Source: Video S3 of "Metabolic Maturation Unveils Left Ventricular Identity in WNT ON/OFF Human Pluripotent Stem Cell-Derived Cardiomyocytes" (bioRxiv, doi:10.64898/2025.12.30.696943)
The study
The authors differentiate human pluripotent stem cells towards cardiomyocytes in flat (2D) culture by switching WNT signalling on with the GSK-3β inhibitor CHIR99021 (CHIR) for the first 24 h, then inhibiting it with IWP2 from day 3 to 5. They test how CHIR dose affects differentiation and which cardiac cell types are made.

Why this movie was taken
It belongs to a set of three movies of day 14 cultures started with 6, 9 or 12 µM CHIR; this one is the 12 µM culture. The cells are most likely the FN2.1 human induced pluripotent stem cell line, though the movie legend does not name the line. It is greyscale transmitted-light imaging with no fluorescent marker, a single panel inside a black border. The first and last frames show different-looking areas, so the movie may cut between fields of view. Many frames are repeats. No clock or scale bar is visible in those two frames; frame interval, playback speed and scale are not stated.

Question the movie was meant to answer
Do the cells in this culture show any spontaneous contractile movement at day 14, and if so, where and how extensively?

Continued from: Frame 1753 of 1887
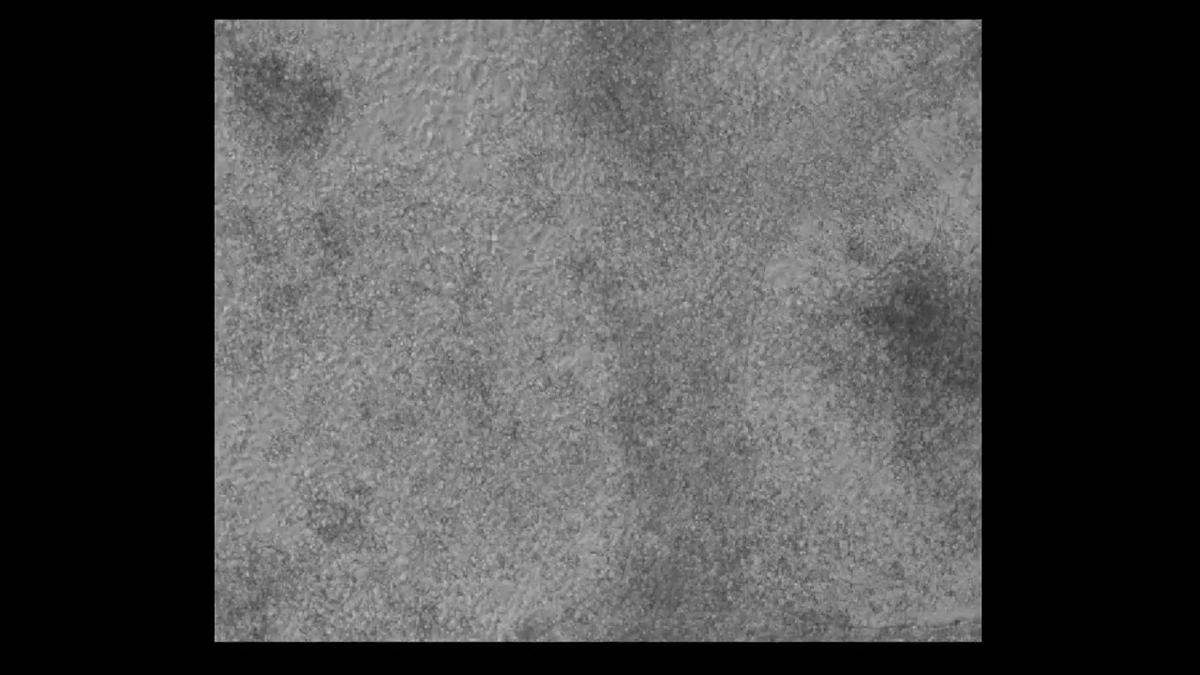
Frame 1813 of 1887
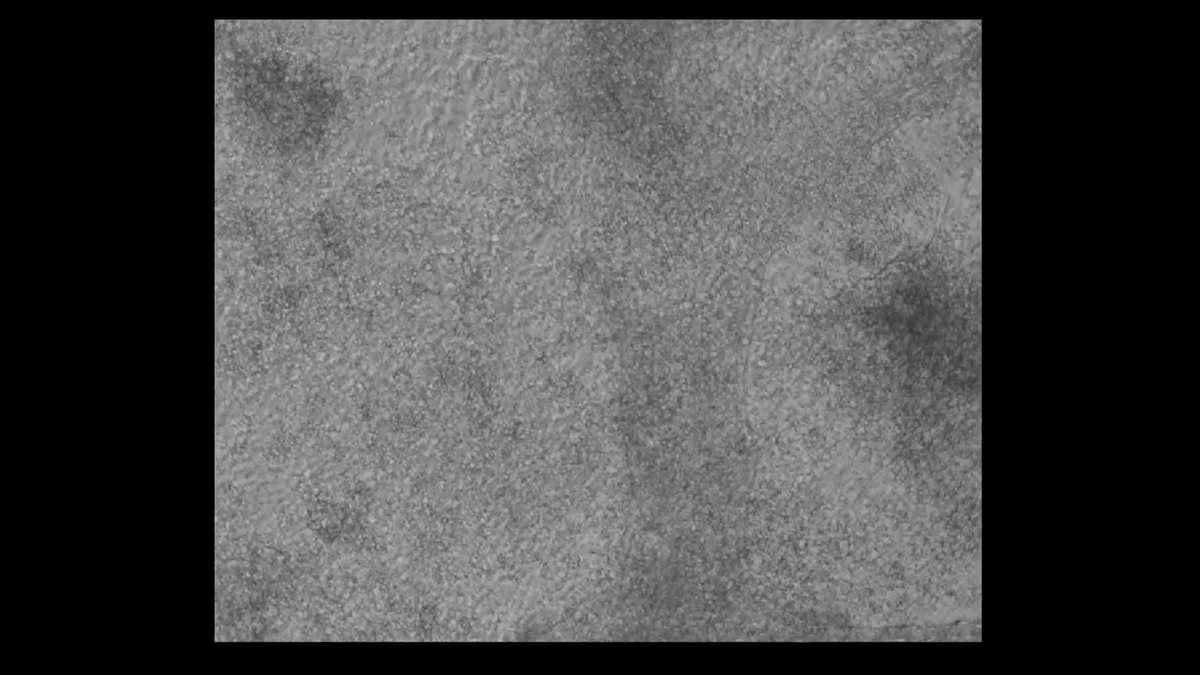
The even carpet, too briefly seen to score at frame 1753, beats strongly and on the same interval as the other areas. Two complete cycles follow about 32 frames apart. In each, the mound farthest from the darkest mound shifts away from it by about 3% of the field width, then swings back past its starting place toward it, and returns to rest. The granular cells and small clusters nearby move with it, while the broad central band moves less than half as far and the darkest mound stays almost fixed. Spacing across the sheet therefore widens, narrows and recovers, which dish movement alone would not produce.

Cardiomyocytes contracting and relaxing probably pull this wide region through cell junctions and matrix. The swing to both sides could reflect opposing pulls at slightly different times, or elastic recoil, but no shortening focus is visible, so many cells may be passively towed. The strongest pull probably lies beyond the mobile mound, since the first jerk points that way. The nearly fixed dark mound shows again that piled-up tissue can be firmly anchored.

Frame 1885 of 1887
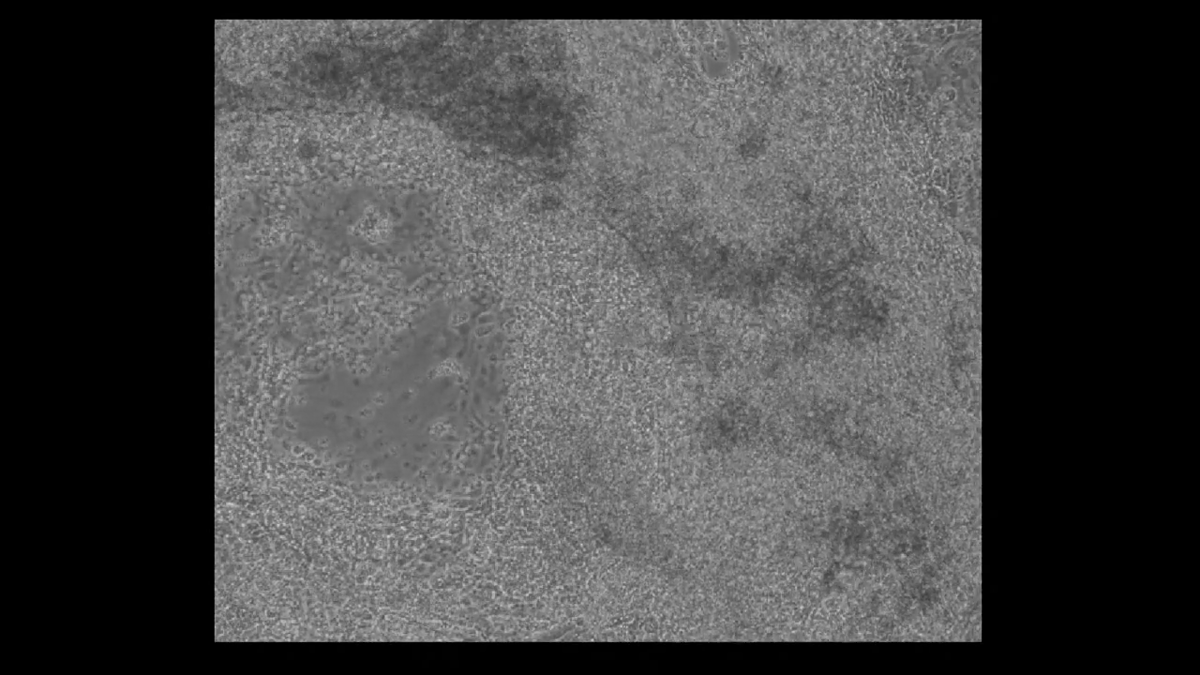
The last area beats weakly on one side and lies still on the other. The dish is moved first, smearing the whole field one way. It then settles where a granular sheet surrounds a sparse island with a smooth floor, a few small clumps and some elongated cells near its edge. The floor may be bare dish or very thin, spread cells. The large dense mound and the smaller thickenings beyond the island are pulled by about 0.6% of the field width, swing past rest and settle, and the next pull begins about 32 frames later, at the end. The island, its rim and its clumps do not move with either. They are probably anchored to the dish or lack coupled muscle.

Over the whole movie, this 12 µM culture contracts spontaneously in nearly every area where the cells form a continuous sheet. The interval stays close to 32 frames throughout, as expected if coupled cardiomyocytes are paced together, though the areas were seen one after another. What varies is the size of the movement, from barely visible in the thick first areas to several percent of the field in the flatter carpets. Sparse margins, the tissue near the well edge and some borders stay still. Cell identity is not shown, and towing makes the extent of active muscle uncertain.

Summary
By day 14 this 12 µM CHIR culture is a patchy tissue: cells pile into mounds and cords within granular sheets, interrupted by thin or open areas. It beats in almost every area where the sheet is continuous. In such cultures, spontaneously firing cardiomyocytes shorten their sarcomeres with each calcium rise, and junctions and matrix pass the force to neighbours. The dish is moved repeatedly, so I counted as beating only deformation that was unequal across the field and reversed.

More than forty such cycles are seen, about 32 frames apart throughout. The thick first areas move by only about 0.5% of the field width (1–413). The flatter carpet and dense loop swing by 2–3.5% (445–1021), the cord and gaps by about 2.6% (1021–1317), the adjoining tissue by 2–2.5% (1317–1421) and the late even carpet by about 3% (1753–1813). Thick tissue beyond the open gaps beats and stretches the bridging strands (1545–1753), and the last area beats weakly beside a still island (1813–1885). Tissue near the well edge and the sparse margin show no beat of their own. Cardiomyocytes probably drive the movement.

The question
Yes. Spontaneous, rhythmic contraction is present from the first frames to the last and spans wide connected sheets, not isolated cells. The even interval, the full return to rest and the steep differences in movement within one field rule out dish motion. Still regions are the exception: the tissue near the well edge (1421–1541), the band and scattered clumps (1545–1753), the sparse island (1813–1885), and anchored borders such as the arch (329–413) and the thin pocket (1317–1541).

The extent of active muscle stays uncertain, because towed cells enlarge the moving area and only parts of the culture are shown. The interval is known in frames only, so beats per minute cannot be given. The effect of CHIR dose cannot be read from this movie alone; in the companion 6 µM movie, the still stretches compared showed no rhythmic movement, which shows that the beat here is not a recording artefact.

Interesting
1. Displacement grades smoothly across moving sheets, from nearly fixed to most mobile (445–773, 1753–1813). A few active patches may tow much passive tissue. Local shortening was clear in one place, between two mounds (329–413). I am confident of the gradient, but not of its cause. Calcium imaging with displacement mapping, then cardiac troponin T staining of the same fields, would separate active from towed cells.

2. Beats start at the cord and reach the gaps about 4 frames later (1021–1317), and most areas swing to both sides of rest. The lag fits activation spreading from the cord side, or force taking time to pass through tissue. The two-sided swing fits multiphasic movement reported in human cardiomyocyte monolayers on rigid plastic, where it is mechanical in origin [PMC9299844]. Confidence is moderate. Voltage or calcium mapping of the same field, then repeating it on a soft gel, would separate these.

3. Smooth-rimmed gaps and bridging strands (1541–1753) suggest that tension pulled the sheet back, though poor attachment or cell loss could also leave gaps. The strands are stretched at every beat while the band beyond stays still, so repeated pulling may help to open gaps. Confidence is low because no retraction was seen. Imaging from day 5, and comparing myosin inhibition with viability staining, would distinguish these.

